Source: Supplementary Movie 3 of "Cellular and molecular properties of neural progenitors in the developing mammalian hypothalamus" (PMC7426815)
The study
The authors label and film cells in cultured slices of embryonic mouse and fetal human hypothalamus to describe their shapes and behaviour. One class of interest is the radial glia-like cell of the mantle zone (the tissue outside the ventricular zone), which has a basal process toward the outer (pial) surface but no apical process to the third ventricle.

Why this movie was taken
To follow one such mantle-zone cell live. Slices (300 µm) were sparsely infected with an adenovirus expressing GFP from the CMV promoter; recording began about 24 h later. Green is GFP filling infected cells; it marks shape, not cell type. No genetic or drug treatment is described. By citation order the slice is probably human (about gestational week 7), but it could be mouse (E12.5). Single panel; confocal maximum projections, 10x air objective with zoom 2. The printed clock is h:min, 00:00 to 25:00; 51 frames suggest about 30 min per frame. No scale bar is visible; the orientation of the pial surface in the frame is not stated.

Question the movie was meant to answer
How do the cell body and process of a mantle-zone radial glia-like cell behave over about a day?

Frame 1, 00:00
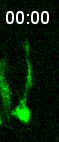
The hypothalamus is built by progenitors lining the third ventricle, whose radial glial processes span the wall and guide newborn neurons outward into the mantle zone. The cell filmed here probably belongs to a second population, radial glia-like cells whose bodies sit in the mantle, keeping a basal fibre toward the pia but no apical attachment to the ventricle. In neocortex, comparable outer radial glia keep dividing away from the ventricle, and their cell body often jumps along the basal fibre just before mitosis. The recording asks whether this cell moves its body, remodels its fibre or divides.

At the start the cell is strongly unipolar and appears to be in interphase. Its GFP-filled body tapers into a single long process, several cell-body lengths, with uneven thickenings that could be varicosities or cytoplasm pooled along the fibre. The process fades at its far end, so its true tip may lie beyond detection or out of the slice volume. No fibre leaves the opposite pole, only a short stub at the flank, as expected without an apical process. If the fibre is basal, it points to the pia. GFP reports shape alone, so a migrating neuron with a leading process remains possible. A dimmer, elongated labelled profile lies alongside.

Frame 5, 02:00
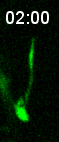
The cell is remodelling its surface and fibre while its body stays put, with no somal jump along the fibre and no mitotic rounding in these two hours. The flank stub has shortened and shifted toward the fibre side, while a short protrusion beside the fibre's root becomes distinct by 01:00, so the apparent taper at the start may partly have been the two overlapping. Actin-driven protrusion and retraction would fit this pace. The body has narrowed and elongated obliquely to the fibre, the opposite of rounding up for division.

The fibre has lost its mid-shaft bend and straightened mainly between 01:00 and 01:30, with little net change in its visible reach. Tension along an anchored fibre could do this, but so could regrowth or tissue movement. Its brightest thickening now lies farther out, perhaps because cytoplasm moved outward along the shaft, although a change in the fibre's depth could also redistribute the GFP signal.

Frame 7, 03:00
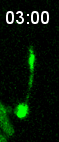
The cell has drawn in its surface protrusions and rounded up, possibly preparing to divide. The oblique body and its side extensions become an oval by 02:30 and a compact, nearly round soma by 03:00, with only slight irregularities at its edge. Cortical actomyosin contraction and loosened adhesion could do this with or without mitosis, and GFP shows neither chromosomes nor a cleavage furrow. The soma has not jumped along the fibre.

The fibre persists through rounding. Its root nearly vanishes at 02:30 but is visible again by 03:00, so it was probably too thin or dim to detect rather than severed. The distal thickening stays roughly in place but swells, while the visible tip pulls back, mostly in the first half hour. Dividing cortical radial glia can likewise keep a thin, varicose fibre, though partial retraction or stress-related beading could look similar.

A dimmer labelled neighbour appears to travel past the soma, opposite to the fibre's direction, if it is the same cell throughout.

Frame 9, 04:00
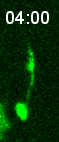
The soma has begun to elongate again without moving along the fibre: the compact body of 03:00 is a slightly tilted oval by 03:30 and longer, with smooth edges, by 04:00. Its long axis is oblique to the fibre, which joins near one shoulder rather than at a pole. Elongation within an hour of rounding could be anaphase stretching, but no cleavage furrow or second body is visible, so cortical relaxation after a non-mitotic contraction fits equally well. The smooth outline at least shows that the earlier side protrusions have not regrown.

The fibre stays connected to the soma while its cytoplasm redistributes. The main thickening shifts a little toward the soma and gains a short side bulge by 03:30, still present but blunter at 04:00. This could be a travelling varicosity or a small local protrusion. The tip looks shorter at 03:30 and reaches farther again at 04:00, so sustained retraction is not supported; the raised background warns that detection is changing too.

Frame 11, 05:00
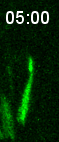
The cell has gone from a compact soma to a long spindle, extending its body into the root of the fibre. By 04:30 the soma's fibre-side end tapers into a thickened root, and by 05:00 a broad wedge of cytoplasm fills roughly the proximal half of the fibre, with no distinct soma. The rear end stays nearly in place and ends in two short points, so this is stretching, not yet translocation. Probably the cortex has relaxed and cytoplasm has flowed into the fibre, perhaps as a prelude to moving the nucleus, which GFP alone cannot locate. The soma's dimming fits the same GFP spread over a longer, thinner cell, though a depth change could contribute.

No furrow or separate daughter appears, which weakens the mitotic reading of the earlier rounding without excluding overlapping daughters.

The distal thickening holds its position but slims and loses its side bulge, while the visible tip shortens, mainly by 04:30. The fibre is therefore thickening near the body as its detectable reach shrinks.

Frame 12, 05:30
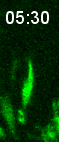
The cell has now moved its body along the fibre, the first clear translocation in the recording. The cytoplasm that formed a long wedge at 05:00 has gathered into a compact, swollen soma about halfway up that wedge. Its front tapers smoothly into the fibre, absorbing the formerly distinct distal thickening, while the visible tip stays nearly in place or shortens slightly. The sequence of stretching forward and then pulling up the rear fits actomyosin contraction behind a nucleus drawn along microtubules, though GFP shows neither.

The rear did not all follow. A small, dim-centred piece remains where the old rear end lay, separated from the soma by a narrow, faint gap. It is probably trailing cytoplasm still joined by a thin strand, but a shed fragment, a small daughter or an underlying cell is possible, so division remains unresolved.

Ragged labelled profiles appear on the side away from the earlier neighbour, probably cells entering the imaged volume.

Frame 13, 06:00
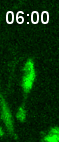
The cell keeps translocating: its soma has advanced again along the line of the fibre, and its rear has moved forward by about half a soma length. The front has not advanced. The slender taper of 05:30 has become a broad, blunt end at nearly the same place, so cytoplasm has filled the visible fibre rather than the fibre growing ahead. The fibre has probably been absorbed into the body or shortened, but a remnant too thin or deep to detect could still extend beyond it. Actomyosin contraction at the rear could push the contents forward in this way.

The small rear piece stays close to its old position and looks more evenly filled. A faint strand now spans most of the widening gap to the soma, favouring a stretched trailing process with a swelling over an unrelated cell. A small daughter still tethered by a bridge would look similar, so division remains unresolved.

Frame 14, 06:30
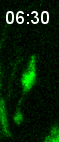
The cell has paused its advance and become bipolar again. Its cytoplasm, spread through a long blunt body at 06:00, has gathered into a compact soma, while the front has slimmed back into a tapered process that reaches slightly farther ahead. The soma's rear has hardly moved, so this is reshaping rather than another forward step. Alternating between stretching and regathering would fit a cell that moves in bouts, probably by cycles of actomyosin contraction and relaxation. The returning taper means the 06:00 note overstated the fibre's absorption: cytoplasm had probably filled its base temporarily.

The rear strand is now clearer, running from the soma's tapered back to the small rear piece, which narrows toward it. This strengthens the reading of a trailing process ending in a swelling, though a small daughter on a bridge is still possible. The piece has shifted slightly away from the soma, but the adjacent neighbour shifted sideways too, so local tissue movement may contribute to the lengthening gap.

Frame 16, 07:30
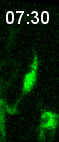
The cell holds its body in place while remodelling its trailing end, so the pause in translocation continues. The small rear piece opens by 07:00 into a dim, splayed structure with several short prongs, like a growth cone. By 07:30 it has drawn up into a flatter patch shifted toward the elongated neighbour, which it meets or overlaps in projection. The strand from the soma persists and swings with it, so the piece is probably a motile process ending that explores by actin-driven protrusion. This weakens the small-daughter and shed-fragment readings, although GFP cannot show whether a nucleus is present.

The soma has slimmed slightly, and the front process remains tapered with little net gain in reach; a very faint continuation beyond it at 07:30 is consistent with a fibre thinner than detection.

On the other side, a large labelled cell with a dim interior and ragged edge appears by 07:30. Its outline changes too much between frames to track, so it may have moved in or changed depth.

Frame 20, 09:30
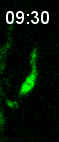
The cell is lengthening at both ends while its body stays almost in place, so this is process remodelling rather than another translocation. The front process extends modestly, mostly by 08:00. By 09:00 it has a thin shaft and a distal swelling, and by 09:30 it is thicker and more even, probably because cytoplasm moved along it. The soma's rear draws out toward the trailing piece, ending slightly behind its 07:30 position, and the body is long and gently curved by 09:30.

The trailing piece pulls clear of the elongated neighbour by 08:30 as a hooked shape, compacts by 09:00, then becomes two-lobed and shifts toward the soma. This suggests a brief contact and then retraction of a motile ending. The joining strand fades and is undetectable at 09:30, when the background is also darker, so thinning or severing are both possible and the fragment and daughter readings stay open.

The ragged cell on the other side is gone by 08:00, so it either moves fast or left the imaged depth.

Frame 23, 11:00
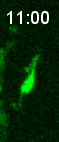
The cell still holds its body in place, but it has begun branching its front process and drawing back the process's thicker part. A side bump near the process's base on the neighbour's side is faint at 10:00. It is a pointed spur by 10:30 and persists at 11:00, consistent with an actin-driven side branch, perhaps sampling nearby tissue. The well-filled part of the front shortens while its tip swings away from the neighbour; a faint continuation beyond it means thinning could explain part of the lost reach. The soma re-compacts by 11:00, without rounding or a visible furrow.

The trailing strand is clear at 10:00, lost at 10:30 and back at 11:00, so its disappearance at 09:30 was probably a detection gap rather than severing. This strengthens the tethered-process reading over a shed fragment. The ending dims and frays, probably as its cytoplasm thins or drains toward the soma.

The elongated neighbour's far end breaks into a gap and a small rounded spot by 11:00, perhaps retraction with a varicosity left behind, or a change in depth.

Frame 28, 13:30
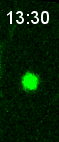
The cell has withdrawn both processes and rounded up completely, probably to enter mitosis. The front process shortens first. By 12:00 to 12:30 its thin shaft has become a broad, faint, frayed veil, and by 13:00 only a ragged cap remains on a plump, tapered soma. The final rounding is fast, leaving a bright sphere by 13:30 with no visible process. The concentrated GFP fits cytoplasm drawn into the body, while mitotic cortical tension would explain the sphere. Stress or early death could also round the cell, and a very thin fibre may persist below detection. No furrow is visible yet.

The trailing strand reaches a faint ending at 12:30 but is a short tail on the soma by 13:00, supporting a retracted process over a tethered daughter.

The soma stays in place, so no jump immediately precedes rounding; its advance ended hours earlier. If this is mitosis, the milder 03:00 rounding was probably non-mitotic, since two divisions so close together are unlikely.

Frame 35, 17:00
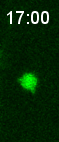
The cell stays rounded and in place for three and a half hours, extending only short protrusions, so the rounding now looks more like a prolonged contracted state than an ordinary mitosis. Neural progenitors usually finish mitosis in one to two hours, yet no furrow, lasting elongation or second body appears. This weakens the 13:30 reading of mitotic entry, and with it the argument that the 03:00 rounding was non-mitotic. A stalled mitosis, or a division with overlapping daughters, remains possible.

The surface is still active: small points form on different sides and are gone or displaced within about half an hour. By 17:00 a blunt stub and a smaller point project from separate sides. These could be actin-driven probes that fail to stabilise, or blebs from a contractile or stressed cortex. No fragmentation or shrinkage indicates death. The soma dims in a single step at 15:30 and then holds level, while the background rises and its grain shrinks at the same moment, so this is a change in recording rather than GFP loss.

No fibre can be made out where the front process lay, even while the background is still dark, so the cell has either withdrawn it or thinned it below detection. The faint elongated profile at the field's edge drops out at 14:30 but is weakly detectable again by 17:00, so it was not lost.

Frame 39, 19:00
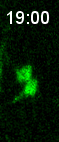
The cell has divided: it elongates by 18:00 with an indentation on one flank, probably late anaphase or early furrowing, and by 18:30 two bodies of roughly similar size lie side by side. Each body is dimmer, but their combined outline is larger and their summed GFP signal does not fall, which fits one cell's contents spread over two flattening daughters. They still touch at 19:00, so abscission cannot be judged.

This overturns the 17:00 note's preference for a non-mitotic contraction. The rounding led to division, though its roughly four and a half hours probably include a long premitotic phase or a delayed mitosis, perhaps through imaging stress.

The daughters quickly lose the spherical shape. One becomes angular with short corners; the other elongates and, by 19:00, carries a thin process about a body length long. That process could be new growth or an inherited fibre refilling with cytoplasm. The difference may be early asymmetry, but GFP reveals neither daughter's fate. The pair also shifts its alignment slightly.

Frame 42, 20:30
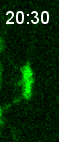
The two daughters stay together and slide into line end to end, while each begins to show a process at its outer end, one robust and one barely detectable. Their offset is mostly lost by 19:30, and by 20:30 they form a slim column whose boundary is hard to see. Renewed adhesion and cortical relaxation after mitosis could produce this, although partial overlap in projection is also possible, and GFP cannot show whether abscission is complete.

The robust process changes little at first, then by 20:00 its visible reach roughly doubles as a beaded strand meeting labelled material at the field's edge. It is dimmer but still traceable at 20:30. This could be fast outgrowth or cytoplasm refilling an inherited fibre; the far part could also belong to a neighbouring cell entering there.

By 20:30 a very faint strand also rises from the other daughter's far end, along the line of the mother's original front fibre. It may be a thin fibre starting to grow or refill, though another cell's fibre lying behind it cannot be excluded.

Both daughters also probe sideways: slender spikes and a broad flare appear by 20:00 and have mostly withdrawn by 20:30, probably short-lived actin-driven protrusions. The two processes differ in thickness and reach, an early asymmetry that says nothing yet about fate.

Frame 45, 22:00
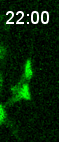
The daughters are pulling apart into two distinct cells, each extending a process away from the other, and their shapes are diverging. At 21:00 they still form one column. By 21:30 a constriction separates them, and by 22:00 a clear gap lies between two bright bodies. One daughter slims into a spindle and shifts slightly away, while its sibling's base stays put, so reshaping and a small displacement both open the gap. A dim strand or veil still spans it, perhaps a remaining bridge, adhesive contact or the sibling's protrusion; abscission cannot be judged.

The spindle's faint fibre is now traceable at all three time points, running about one mother-cell diameter from its far end along the path of the mother's front fibre. This strengthens the reading of a real, very thin process, newly grown or refilled.

Its sibling keeps the thicker fibre and becomes broad and angular. It sends out a thin side branch with a swollen end by 21:00, a pointed spur by 21:30 and a wide flare merging with the fibre's thickened base by 22:00, probably renewed actin-driven exploration. The thicker fibre still reaches toward the labelled cell at the field's edge, where contact or overlap is unresolved. The daughters differ in body shape and fibre thickness, not yet in any known fate.

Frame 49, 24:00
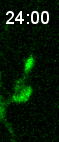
The daughters keep separating but stay linked by a thin connection, and both are regathering their cytoplasm into shorter, fuller bodies. The spindle-shaped daughter shifts slightly away from its sibling. It is slim at 22:30, draws a tapered tail toward the sibling by 23:00, then shortens into a compact oval by 24:00. Its tail meets the sibling's pointed apex at 23:00, and only a dim, wispy strand spans the wider gap at 24:00. This could be a stretched midbody bridge or two processes in contact, so abscission remains unresolved. Its own faint far fibre is visible at 22:30, lost at 23:00 and weakly back by 23:30 to 24:00, so it lies near the limit of detection.

The daughter with the thicker fibre stays in place. Its spur and flare merge into a broad triangle by 23:00, then it rounds into an oblique, bean-shaped body with a dim veil facing its sibling, probably through renewed actomyosin contraction. Its fibre is clear at 23:00 but faint by 24:00, so thinning or partial retraction is possible.

The cell at the field's edge has a slender process leading away from the pair, faintly present since 20:30 and clearer from 22:30. It is probably that cell's own, though a continuation of the daughter's fibre cannot be excluded.

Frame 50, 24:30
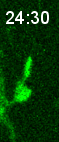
The daughters have stretched back toward each other, so their separation fluctuates with their shape and is not steadily widening. The daughter with the faint far fibre changes from a compact oval to a slim spindle; its far end hardly moves while its near end extends toward its sibling, and the faint fibre itself is not clearly detected against the brighter background. The wispy strand between the pair is now a continuous, tapered link to the sibling's apex. Better detection may explain part of this, but the elongation is real. Either a persistent midbody bridge or an adherent process would fit, so abscission remains unresolved.

The daughter with the thicker fibre stays in place and fills out from a bean into a broad, angular body, its dim veil becoming part of the soma. Cytoplasm has probably spread into that flattened edge as cortical contraction eased. Its fibre root is clear again and reaches the cell at the field's edge, so the 24:00 fading was probably weak detection rather than retraction. Whether they touch or only overlap is still unknown.

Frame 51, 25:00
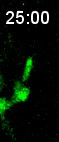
The daughters end the recording as two distinct but closely apposed cells, with cytoplasm gathering around the fibre that runs to the cell at the field's edge. The fibre's root is now a broad bridge, although the darker background should favour thinner signal, so this thickening is probably real. The edge cell has also concentrated beside it, so its own protrusion may contribute; contact, overlap or fusion of their outlines in projection cannot be told apart. The daughter with this thicker fibre pulls its brightest cytoplasm into a compact core, leaving a dim veil toward its sibling.

The sibling remains a slim spindle in place. Its faint far fibre and its link to the veil are no longer traceable, but the darkened image could hide thin strands, so abscission and the fibre's persistence remain unresolved.

Over the day, this mantle-zone cell advanced its body in a brief bout, withdrew its processes, rounded up and divided hours later without returning to its starting position. The daughters differ in shape and in the thickness of their oppositely directed processes; their fates remain unknown.

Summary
The labelled cell behaves as a motile progenitor whose body, processes and division are loosely coupled. Its identity as a mantle-zone radial glia-like cell comes from the study; GFP shows only shape. It began unipolar, with a long fibre and no detectable opposite process (00:00). It compacted around 03:00, stretched into the fibre by 05:00, then moved its body along it by 05:30 to 06:00, leaving a swelling joined by a thin strand. Rear actomyosin contraction probably drove this step. From 06:30 to 11:00 the body stayed roughly in place while both processes extended, retracted and branched.

The cell withdrew its visible processes by 13:00, was spherical by 13:30 and stayed round until about 17:30. It elongated by 18:00, and two similar-sized daughters lay together by 18:30. They aligned end to end (20:30), separated into distinct bodies by 22:00 and remained closely apposed at 25:00. One carried a robust process from 19:00. The other became a slim spindle with a very faint fibre at its far end, clearest from 21:00 to 22:30. Abscission and fate remain unresolved.

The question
The movie answers this partly. The body makes one clear advance along the fibre (05:00 to 06:00), about two soma lengths, then mostly reshapes in place and divides (18:00 to 18:30). The fibre is dynamic: it thickens, shortens, regrows and branches (00:00 to 11:00), then disappears from view before division (11:30 to 13:30). The advance ends about twelve hours before division, so it does not match the jump just before mitosis typical of cortical outer radial glia. A stationary division is not exceptional, however: about a quarter of process-bearing human cortical basal radial glia divide without that jump (PMC11098750). Complete fibre retraction is not proven, since a thinner remnant could escape detection. One cell, with no orientation or identity marker shown, cannot establish pial direction, typical behaviour or daughter fate.

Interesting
First, the daughters' processes point in opposite directions: the robust one lies near the path of the mother's trailing process, and the faint one follows the line of her front fibre (compare 09:30 with 21:30). Each daughter may take over one of the mother's two poles, by refilling a hidden remnant or growing along a favourable track. The directions are clear, inheritance is a guess, and a background fibre could mimic the faint strand. Membrane-targeted GFP at higher resolution, with laminin and vessel staining, could test it.

Second, rounding lasted about four and a half hours before division. Another cell filmed in this study (Supplementary Movie 2) also loses its visible fibre on rounding, but has two daughters with fibres within about an hour. The long rounding here could be a premitotic contraction or delayed mitosis, perhaps from phototoxicity. The duration is fairly certain, the cause is not. H2B-mCherry or a FUCCI reporter, filmed at shorter intervals and lower light doses, would separate these.

Third, the daughters differ in shape and fibre thickness, and one reaches a labelled neighbour, which might reflect unequal inheritance or contact signalling. The shape difference is clear, contact is uncertain, and any link to fate is speculative: in human cortical basal radial glia, inheriting the basal process does not predict which daughter stays a progenitor (PMC11098750). Longer tracking, then SOX2, HOPX and HuC/D staining with super-resolution imaging of the junction, could test it.

